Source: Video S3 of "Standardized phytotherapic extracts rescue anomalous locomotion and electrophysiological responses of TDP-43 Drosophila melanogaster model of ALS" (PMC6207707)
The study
The authors use adult male Drosophila in which TBPH, the fly homolog of the ALS-linked protein TDP-43, is knocked down by RNAi in motoneurons with the D42-GAL4 driver. They test climbing, walking, sleep, flight-muscle recordings and responses to volatile anaesthetics, with or without Mucuna pruriens or Withania somnifera extract in the food.

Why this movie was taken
It belongs to a set filming flies of different genotypes and treatments after a volatile anaesthetic. This one shows GAL4 control flies, without the knockdown, after diethyl ether. Two whole flies are seen in a single colour view against a blue-green background; there are no fluorescent markers, so colours are simply those of the flies and surface. The frames carry no label, clock or scale bar. Frame interval, magnification, ether dose and time since exposure are not stated for the movie. The file has 751 frames.

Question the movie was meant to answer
What do GAL4 control flies do after ether, and does any body part move, how and when?

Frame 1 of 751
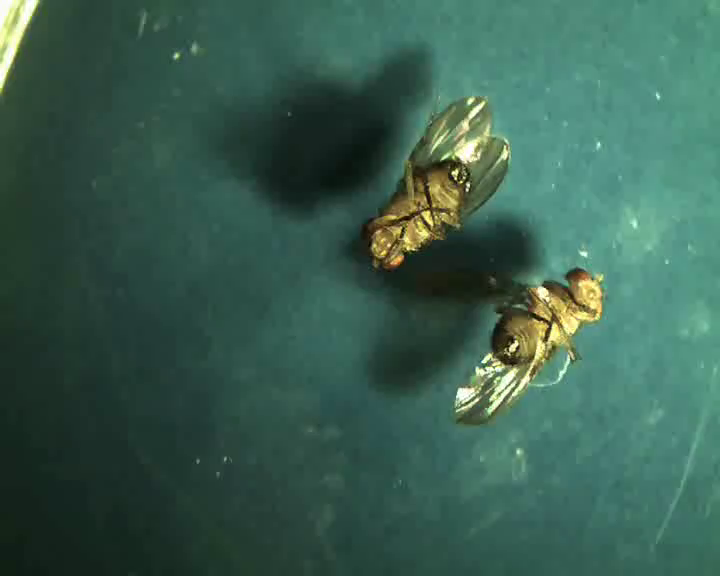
Both flies appear anaesthetised: they lie belly-up or tilted onto one side, most legs folded and crossed over the thorax and abdomen, wings spread beneath or beside them. One leg of the upper fly, probably a hind leg, is not folded up: its femur runs along the side of the abdomen and its outer part seems to reach, faintly, along the edge of the near wing. An alert fly would normally right itself within seconds, so this posture suggests that ether has suppressed righting, although one frame cannot show whether any part is moving. The dark abdominal tips fit the adult males used here.

Normally, the brain and the leg and wing circuits of the thoracic ganglia drive motoneurons, whose glutamatergic terminals excite the muscles; leg sense organs feed back to coordinate each joint. In other work, volatile anaesthetics depress this system at several points, including transmitter release and neuronal excitability, and coordinated behaviour is lost. Suppression need not be uniform: in flies with certain potassium-channel defects, such as Shaker or ether-à-go-go mutants, ether provokes vigorous leg shaking, exposing hyperexcitable motor circuits.

These controls carry the GAL4 driver without the knockdown, so their motoneurons should retain normal TBPH, an RNA-binding protein needed for healthy neuromuscular synapses. They therefore supply the baseline: which movements, if any, persist or return under ether when the motoneurons are intact. The folded legs could reflect residual flexor tone or passive joint posture; later frames may help to distinguish these.

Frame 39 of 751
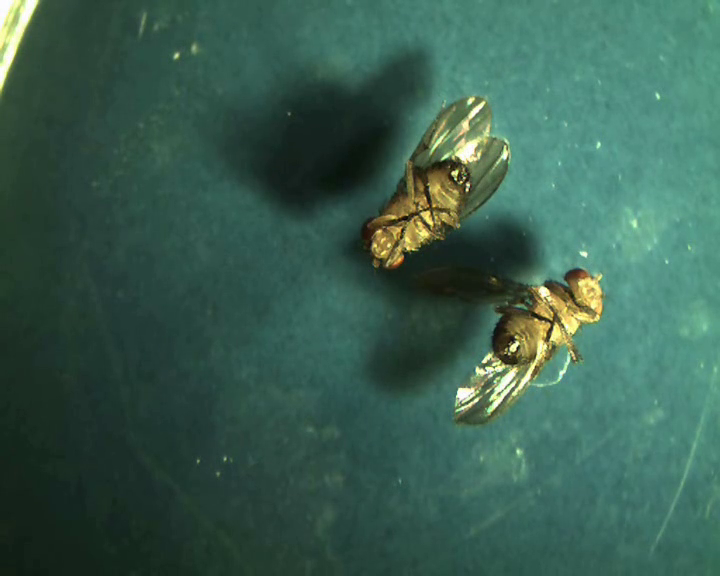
Neither control fly rights itself or steps, but the upper fly's probable hind leg is already moving very slowly. Its femur stays still along the abdomen while the outer leg creeps inward about the knee, roughly 20 degrees, so that its tip approaches the near wing's margin from outside. The wings, abdomen and background hold their places, so neither the body nor the dish is drifting. The heads and the other crossed legs keep essentially the same positions. Neither fly shows the sustained, vigorous leg shaking of Shaker-type mutants, so ether is not visibly provoking hyperexcitable motor output, although a very fast or small tremor could be missed.

A slow creep of one knee could come from weak firing of tibial flexor motoneurons. It could equally be a joint settling toward its resting angle as opposing muscle tone fades, and nothing yet separates the two. Elsewhere ether probably holds central drive to the leg and wing motoneurons, and perhaps transmission at their synapses, too low for visible movement. The frame interval is unknown, so no speed can be given.

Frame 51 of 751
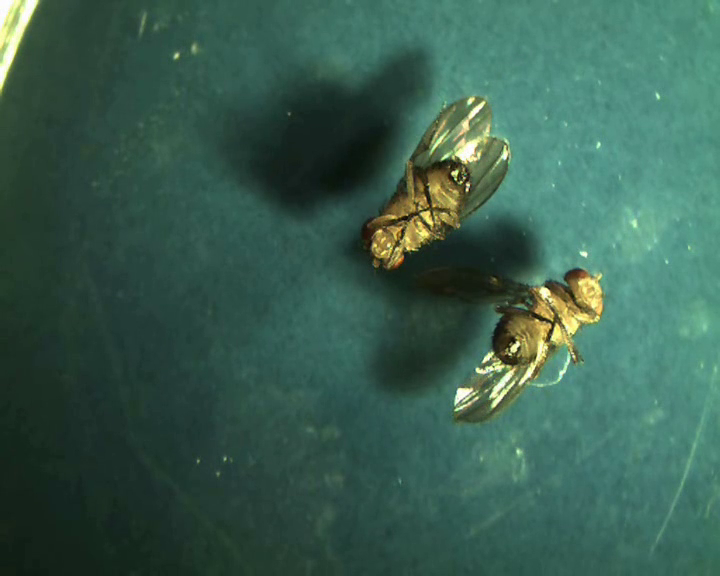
The lower fly now makes a small but genuine movement while righting, stepping and wingbeat stay suppressed. In the second half of the interval its near wing shifts slightly toward the abdomen, and the leg lying along that wing changes with it. The wing's shadow shifts too, while the head holds still and the upper fly's body stays fixed, so this is neither image noise nor a knock to the dish.

The wing does not beat, and it moves only a small fraction of its width. A brief contraction of a steering muscle at the wing hinge could do this. The adjacent leg pressing against the wing or releasing it is just as likely, because both move together. Either way, some muscle or stored elastic force still acts on the thorax under ether.

The upper fly's hind leg hardly moves in this short interval. Firing too weak or sparse to move a joint would be invisible here, so the stillness of the other parts does not mean that their motoneurons are silent.

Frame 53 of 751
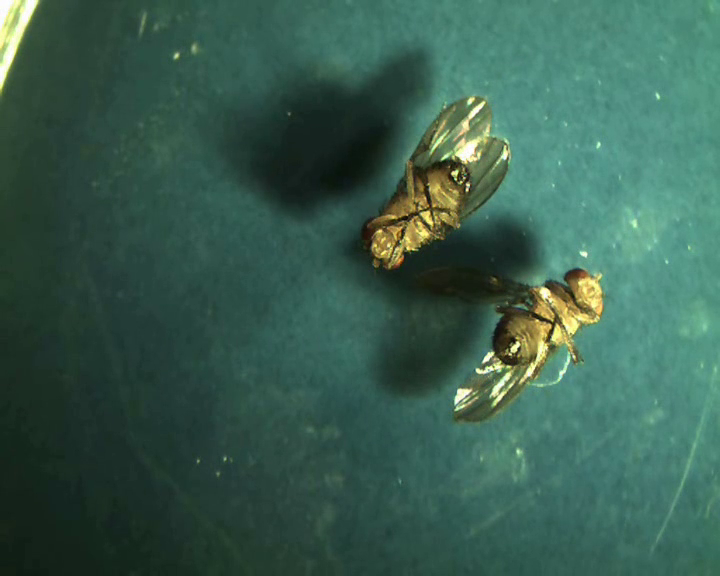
The lower fly's near wing takes another small step toward the abdomen, continuing the shift that had just begun. The leg beside it changes again, while the head stays in place and the abdomen shifts far less than the wing. Because the displacement adds up in one direction and is held, it is a posture change rather than a flicker.

A wing drawn in by degrees could reflect brief activity of direct wing muscles, which set the angle of the hinge, or a leg sliding along the wing as its muscle tone changes. The large indirect flight muscles need not be involved, since there is no beat. The abdomen itself shows no clear bending.

The upper fly shows no new event. The interval spans only two frame numbers, so it says little about the depth of anaesthesia, but it confirms that control flies are not completely still under ether.

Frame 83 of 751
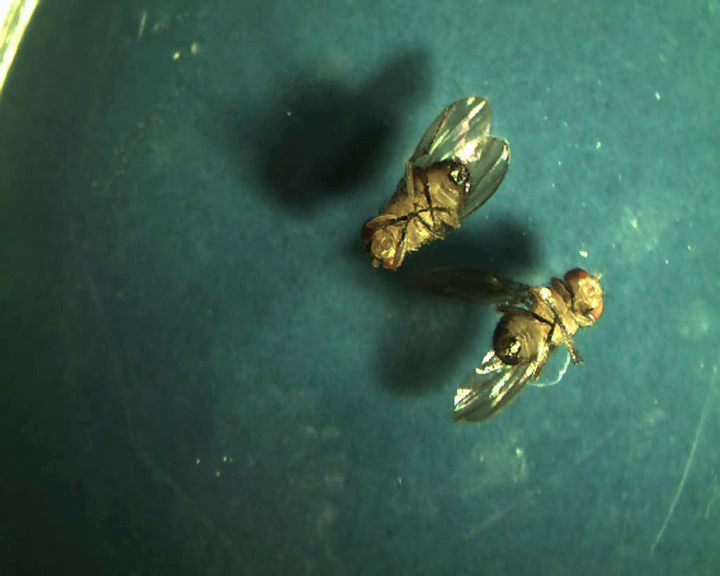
Forelegs are now moving in both control flies, although ether still blocks righting, walking and wingbeat. In the upper fly a foreleg folded against the face slides outward across the eye, so the visible part of the eye passes from the outer to the inner side of the leg. The antenna and head outline do not shift, so the leg moves rather than the head. In the lower fly, early in the interval, a foreleg tip withdraws from the far eye, which becomes exposed, and leaves a dark mark beside the mouthparts that persists. The near wing finishes its small shift and then stays put.

The foreleg joints are driven from the prothoracic ganglion. Weak output there may therefore survive ether, though a loss of muscle tone could also let a folded foreleg slide. The proboscis does not extend.

The upper fly's hind leg continues its slow inward creep over the near wing, only a few degrees here. Movement now involves fore and hind legs in different flies at different times, without rhythm or coordination between joints.

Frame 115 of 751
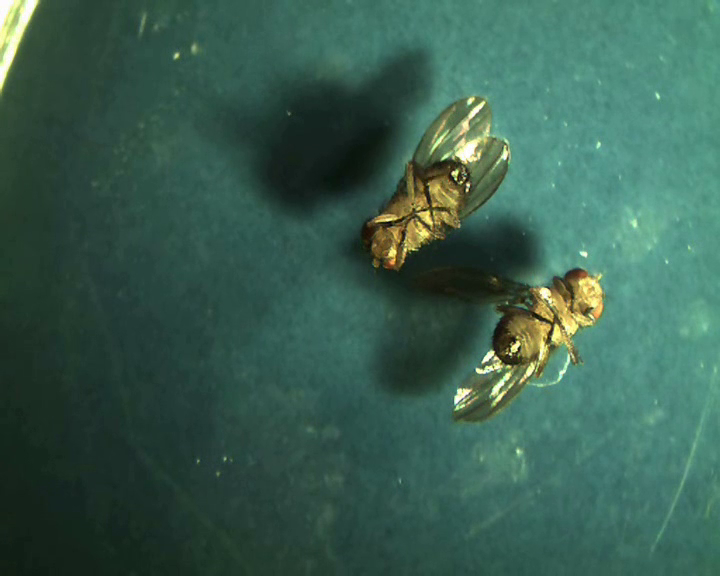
The upper fly's probable hind leg now folds in a slow, unmistakable sweep, the largest movement so far, while ether still prevents righting. Its femur stays fixed along the abdomen as the outer leg swings about the knee through roughly 65 degrees: it leaves the near wing early in the interval, passes over the wing base and lies across the end of the abdomen at the close. The abdomen and wings do not move, so this is true bending at the knee.

Closing this joint takes net flexor force. In other work, slow tibial flexor motoneurons of the fly leg fire even at rest and control low-force postural movements [PMC7347388], so persistent or returning firing of such units is a good candidate. Extensor tone fading against elastic joints could also let the knee close.

One of the upper fly's forelegs also tilts slightly against the face around the middle of the interval. In the lower fly, legs beside the abdomen adjust a little late on, while its wing and abdomen hold position and the dark mark by the mouthparts persists.

The sweep is smooth and in one direction. It resembles slow postural output rather than leg shaking.

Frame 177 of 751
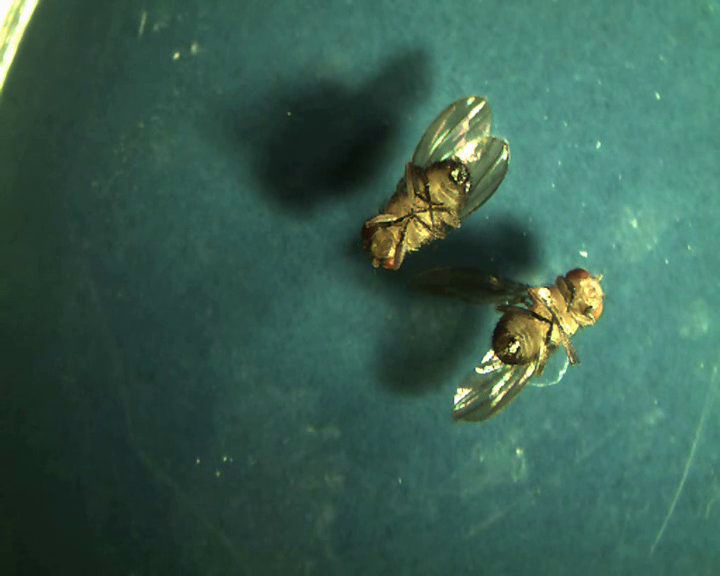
The upper fly's probable hind leg finishes folding. In the first part of the interval its outer segments sweep on across the abdomen, and they come to rest near the other crossed legs, where the tip makes an X. The leg then keeps this folded posture with little further change, and the femur, abdomen and wings stay still throughout.

From lying over the wing, the knee has now closed through more than 100 degrees as seen from this side. The stroke slows and stops as the knee nears full flexion, as expected if steady, weak flexor force works against joint stiffness. Tonic firing of slow flexor motoneurons would supply such force, though passive recoil into a folded resting posture is not excluded; renewed opening of the knee would weigh against a purely passive fold.

The lower fly shows only a slight shift at the head, and its legs, near wing and abdomen hold position. Neither fly shows leg shaking, stepping, wingbeat or righting, so a single joint moves through a large range without engaging the coordinated circuits that righting needs.

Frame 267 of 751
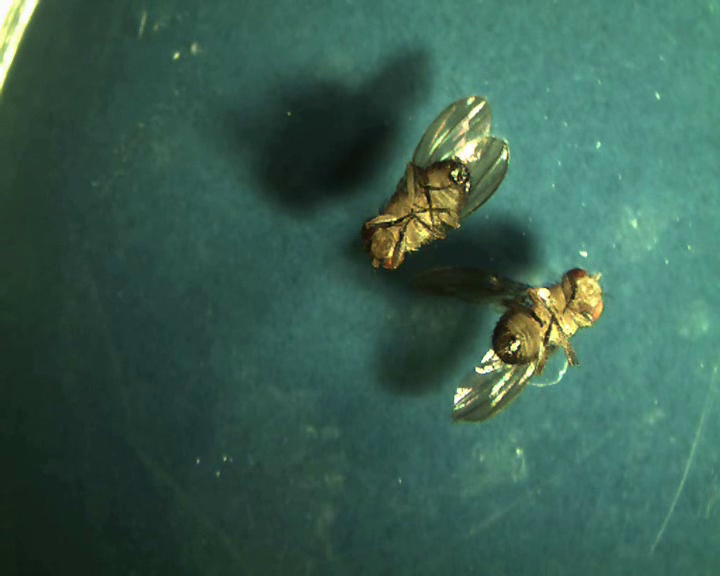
The upper fly's folded hind leg begins to open again, so its earlier folding is reversible. Through most of the interval the outer segments stay crossed in an X over the abdomen, curling slightly further. Near the end, the leg starts swinging back toward the abdominal tip about the same stationary knee.

One-way loss of tone does not readily explain a knee that closes, holds and then reopens. A change in the balance between tibial flexor and extensor motoneurons is now the better explanation, with extensors firing or flexors falling silent and letting elastic joints recoil.

In the lower fly, a leg that lay across the base of the abdomen shifts clear of it between about a third and half of the way through and stays there, while the abdomen and wings hold position. Late on, its head tips slightly and the dark mark beside the mouthparts fades as the foreleg tip there changes angle. The wings and trunk do not follow, so weak neck or foreleg muscle activity is plausible.

Each part moves at its own time, and nothing oscillates: this is slow postural movement rather than leg shaking. It may mean that anaesthesia is lightening, but no stepping or righting accompanies it.

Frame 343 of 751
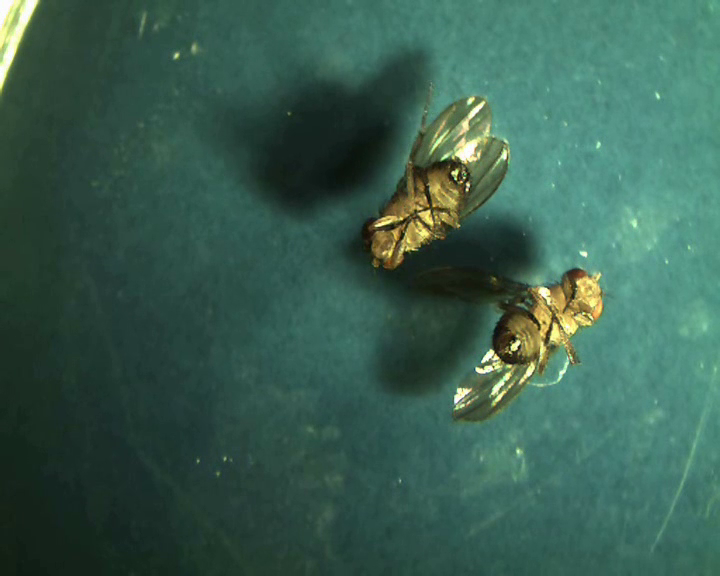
The upper fly's probable hind leg now opens fully, although ether still blocks righting. Its outer part swings back past the abdominal tip, pauses there early in the interval, then crosses the near wing and by the end points out beyond the wing base, further open than when the movie began. The knee opens through roughly 130 degrees while the femur, abdomen and wings stay put.

This reverses the earlier folding stroke along almost the same path. The pause and the overshoot past the starting angle suggest that tibial extensor motoneurons fire and their synapses transmit, rather than that the leg only drops back to rest. Elastic recoil after flexors switch off could still contribute. The whole fold-and-open cycle happens once and slowly, unlike leg shaking.

At the very end the upper fly's foreleg begins to slide back across the eye, hiding part of it; the antenna holds its place, so the head has not turned. In the lower fly, the head and the foreleg tip beside the mouthparts shift slightly. Local output is thus present in both flies, without stepping, wingbeat or coordinated righting.

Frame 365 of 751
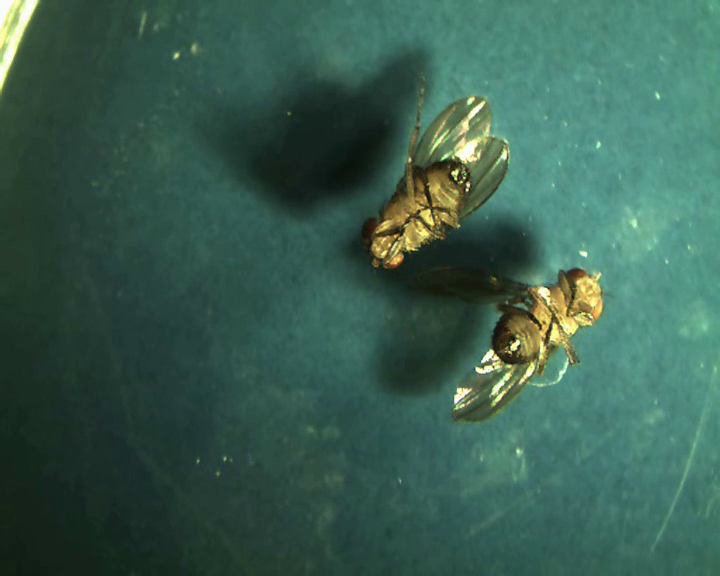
The upper fly holds its probable hind leg open while its forelegs begin to move. At the hind leg the knee angle barely changes, but the outer joints straighten, so the tip swings a little further from the wing without folding back. Holding the leg out could take sustained low-level activity; in other work on fly legs, slow motoneurons control low-force postural movements and fast ones drive ballistic movements [PMC7347388]. Without opposing flexor activity, joint stiffness could also hold it.

At the front, a foreleg slides inward across the face, and the eye it was crossing reappears on the outer side of the leg early in the interval and stays exposed. The antenna keeps its place, so this is leg movement rather than head turning. It reverses the outward slide made early in the movie, which makes passive settling a poor explanation for both. The second foreleg begins to fold inward too.

In the lower fly, the folded foreleg beside the neck eases slightly away from the eye, while its near wing and legs by the abdomen show no clear movement. Neither fly regains righting or shows leg shaking.

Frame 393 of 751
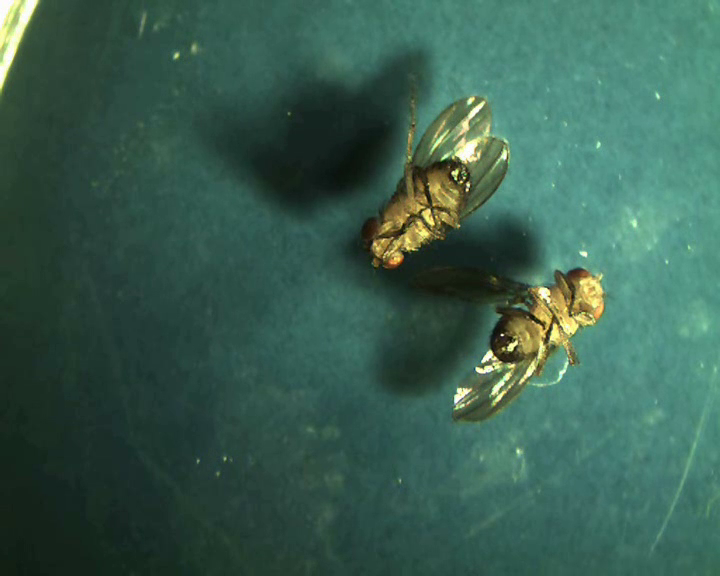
The upper fly's forelegs now fold well inward, the clearest movement of this interval. Both slide across the face toward the thorax until the near eye stands almost fully exposed, while the head outline moves very little. Two forelegs moving together suggests a shared weak drive from the prothoracic leg circuits, though simultaneous change in muscle tone is possible.

Its extended hind leg keeps swinging slowly away from the wing by roughly 10 degrees. The femur hardly shifts, so the swing still occurs mainly at the knee. Since the same leg has already folded and reopened, slow changes in extensor and flexor activity remain the better explanation, but a drift in one direction does not prove it.

The lower fly's abdomen now moves as well: from early in the interval its dark tip shifts slightly outward and turns a little, while the near wing holds position. Segmental muscles may be bending or lengthening the abdomen, and a pressure change in the body cavity could look similar. Its head also shifts slightly.

Motor output thus remains local and slow: neither fly shows leg shaking, wingbeat, stepping or righting.

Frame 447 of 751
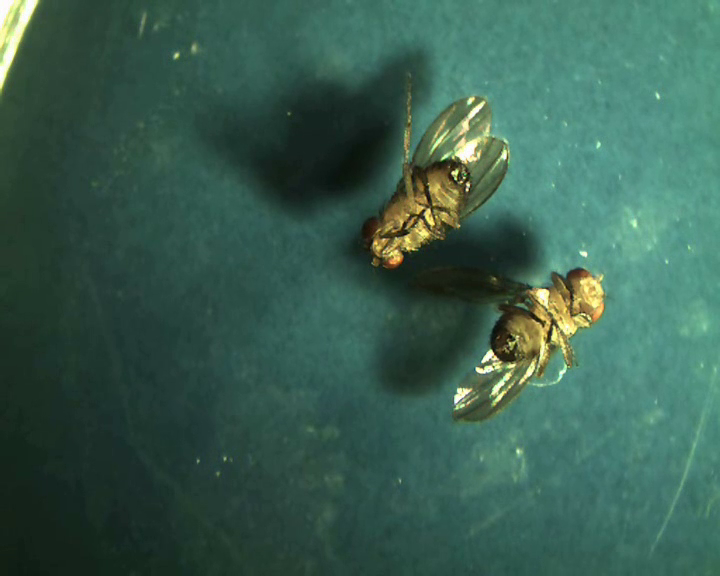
The lower fly's abdomen now moves more convincingly. Early in the interval its terminal segments change angle in one step, so that the dark tip presents a different face and loses its bright glint. The tip then holds this new orientation to the end while the thorax and wings stay in place, which makes a whole-body roll less likely. Segmental abdominal muscles have probably bent or retracted the tip, driven by motoneurons in the abdominal part of the ventral nerve cord. A slow pressure change in the body cavity could also tilt it, and no second contraction follows. A leg beside the abdomen shows slightly more clearly at the end, perhaps a small adjustment.

The upper fly's hind leg stays extended and creeps only a little farther from the wing, with no return stroke. Weak tonic drive and passive joint stiffness therefore both remain possible. Activity is still local: neither fly shows leg shaking, stepping, wingbeat or righting.

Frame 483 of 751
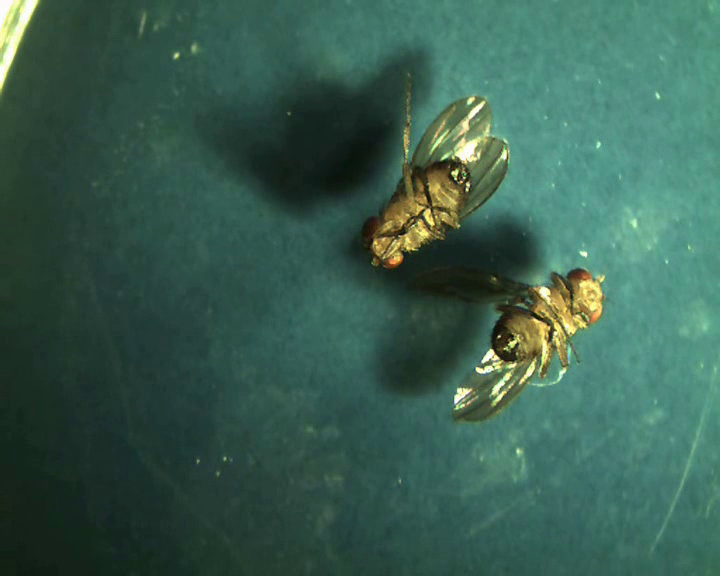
The lower fly's legs now rearrange over a longer stretch than in its earlier brief shifts. From about the first third of the interval they slide over the thorax, partly covering the pale cuticle near the wing base. Beside the abdomen, a thin distal segment separates from the neighbouring leg and stands clear by the end. The wings barely shift, so a whole-body roll is unlikely. Several leg motoneurons are probably firing weakly, and their synapses must then be transmitting; loosening flexor tone could contribute. The movement builds up without visible reversal, so it resembles slow postural adjustment more than leg shaking, although fast oscillation could be missed.

The same fly's head tips slightly early on, and its abdominal tip keeps roughly its earlier angle, with only small changes that do not establish another contraction. The upper fly's hind leg has nearly stopped drifting and remains extended, which fits either weak tonic drive or joint stiffness. Its forelegs stay folded inward until late, when they begin to ease back toward the face.

Activity in both flies supports gradual lightening of anaesthesia, but the circuits for stepping and righting still show no coordinated output.

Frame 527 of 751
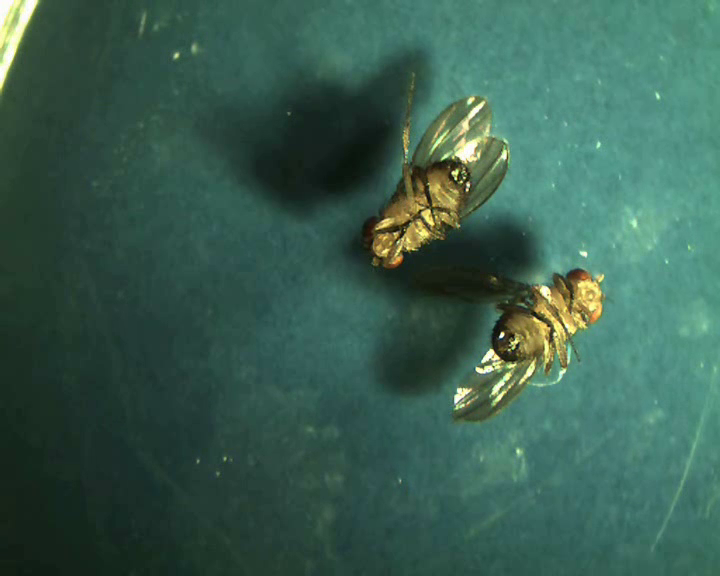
The upper fly's forelegs swing back over the face, reversing the inward fold they made earlier. Through the interval the pale outer part of one foreleg slides outward and covers much of the near eye again, while the head barely shifts. Forelegs that fold and return are better explained by alternating weak muscle activity than by a one-way loss of tone, although elastic return after release could supply part of it.

The lower fly's abdomen also moves back, better evidence for reversible muscle action than its earlier single tilt. Soon after the interval begins, the dark tip regains a bright glint and then holds this orientation to the end while thorax and wings stay put. The segmental muscles that bent the tip have probably relaxed, or their antagonists contracted; changing body-cavity pressure could do the same. The legs over its thorax continue to rearrange slightly.

The upper fly's hind leg stays extended, but late in the interval its outermost part curves slightly back toward the wing. A small tarsal flexion is probable, driven by weak muscle activity or by tendon tension.

Ether still seems to prevent coordinated recovery: neither fly shows righting, stepping, wingbeat or repeated leg shaking.

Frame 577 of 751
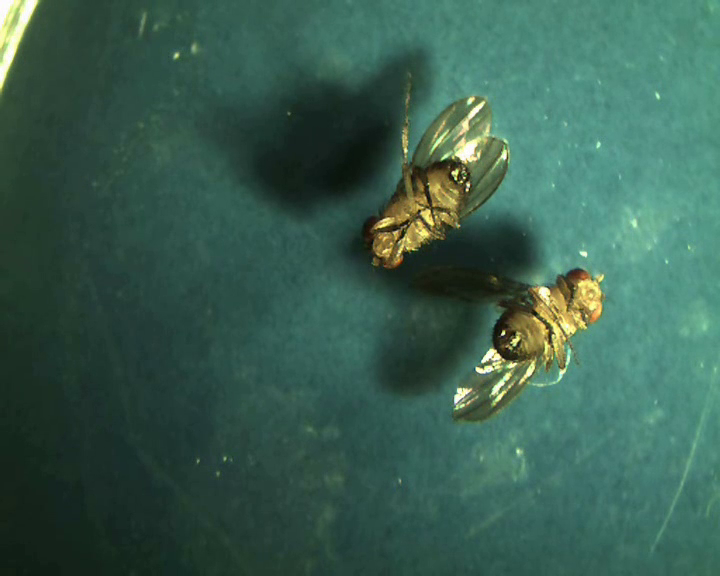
The lower fly's legs make a quick step early in the interval: those lying across its thorax shift and uncover pale cuticle near the wing base, with no roll of the body. A short burst in a few leg motoneurons is likely, although one leg slipping off another would look similar. The legs beside the abdomen then adjust slightly.

Its abdomen tilts again, so that movement now looks recurrent as well as reversible. From about the middle of the interval the dark tip loses the bright glint it had regained, and the glint is nearly gone by the end, while the wings stay put. Segmental muscles driven intermittently by abdominal motoneurons are a good candidate, though slow changes in body-cavity pressure could also cycle.

In the upper fly, the outermost part of the extended hind leg, which had curved toward the wing, straightens again by the end. That makes small reversible tarsal movement more credible. Its foreleg slides further over the near eye, completing the return begun earlier; the head does not follow.

Output remains slow and local: neither fly shows leg shaking, stepping or righting.

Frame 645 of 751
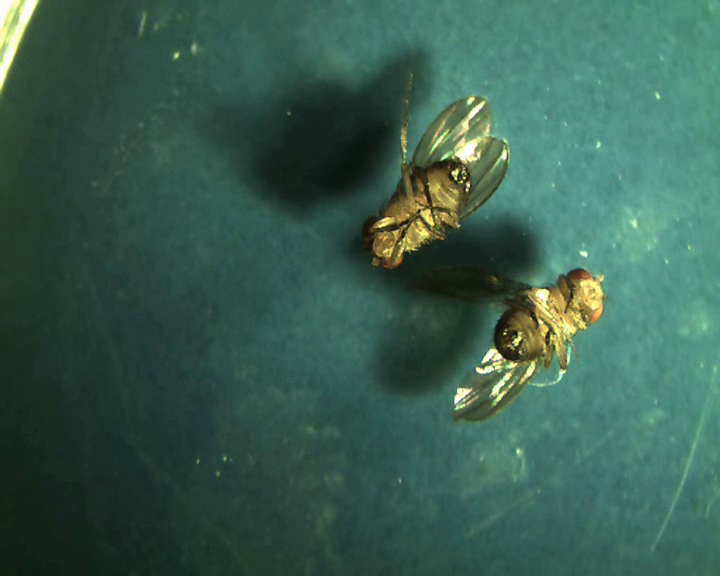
The lower fly's leg motor system makes its clearest adjustment so far. Late in the interval, the legs crossing the base of its abdomen rearrange: the dark segment that lay there gives way to paler segments running obliquely over the thorax, and the legs beside the abdomen close up, with the thin distal segment no longer standing clear. The wings and head stay in place, so this is not a roll of the body. Several leg joints shifting together suggests that more leg motoneurons are being recruited, probably as ether clears, though loosening flexor tone could contribute.

The abdominal tip brightens briefly around the first third, then changes again, which fits continued small tilts; the glint alone cannot show a regular rhythm.

The upper fly's hind leg remains extended, its tip bending marginally toward the wing, too little to establish active flexion. Neither fly shows righting, stepping, wingbeat or visible leg shaking, so coordinated output still lags behind local movement.

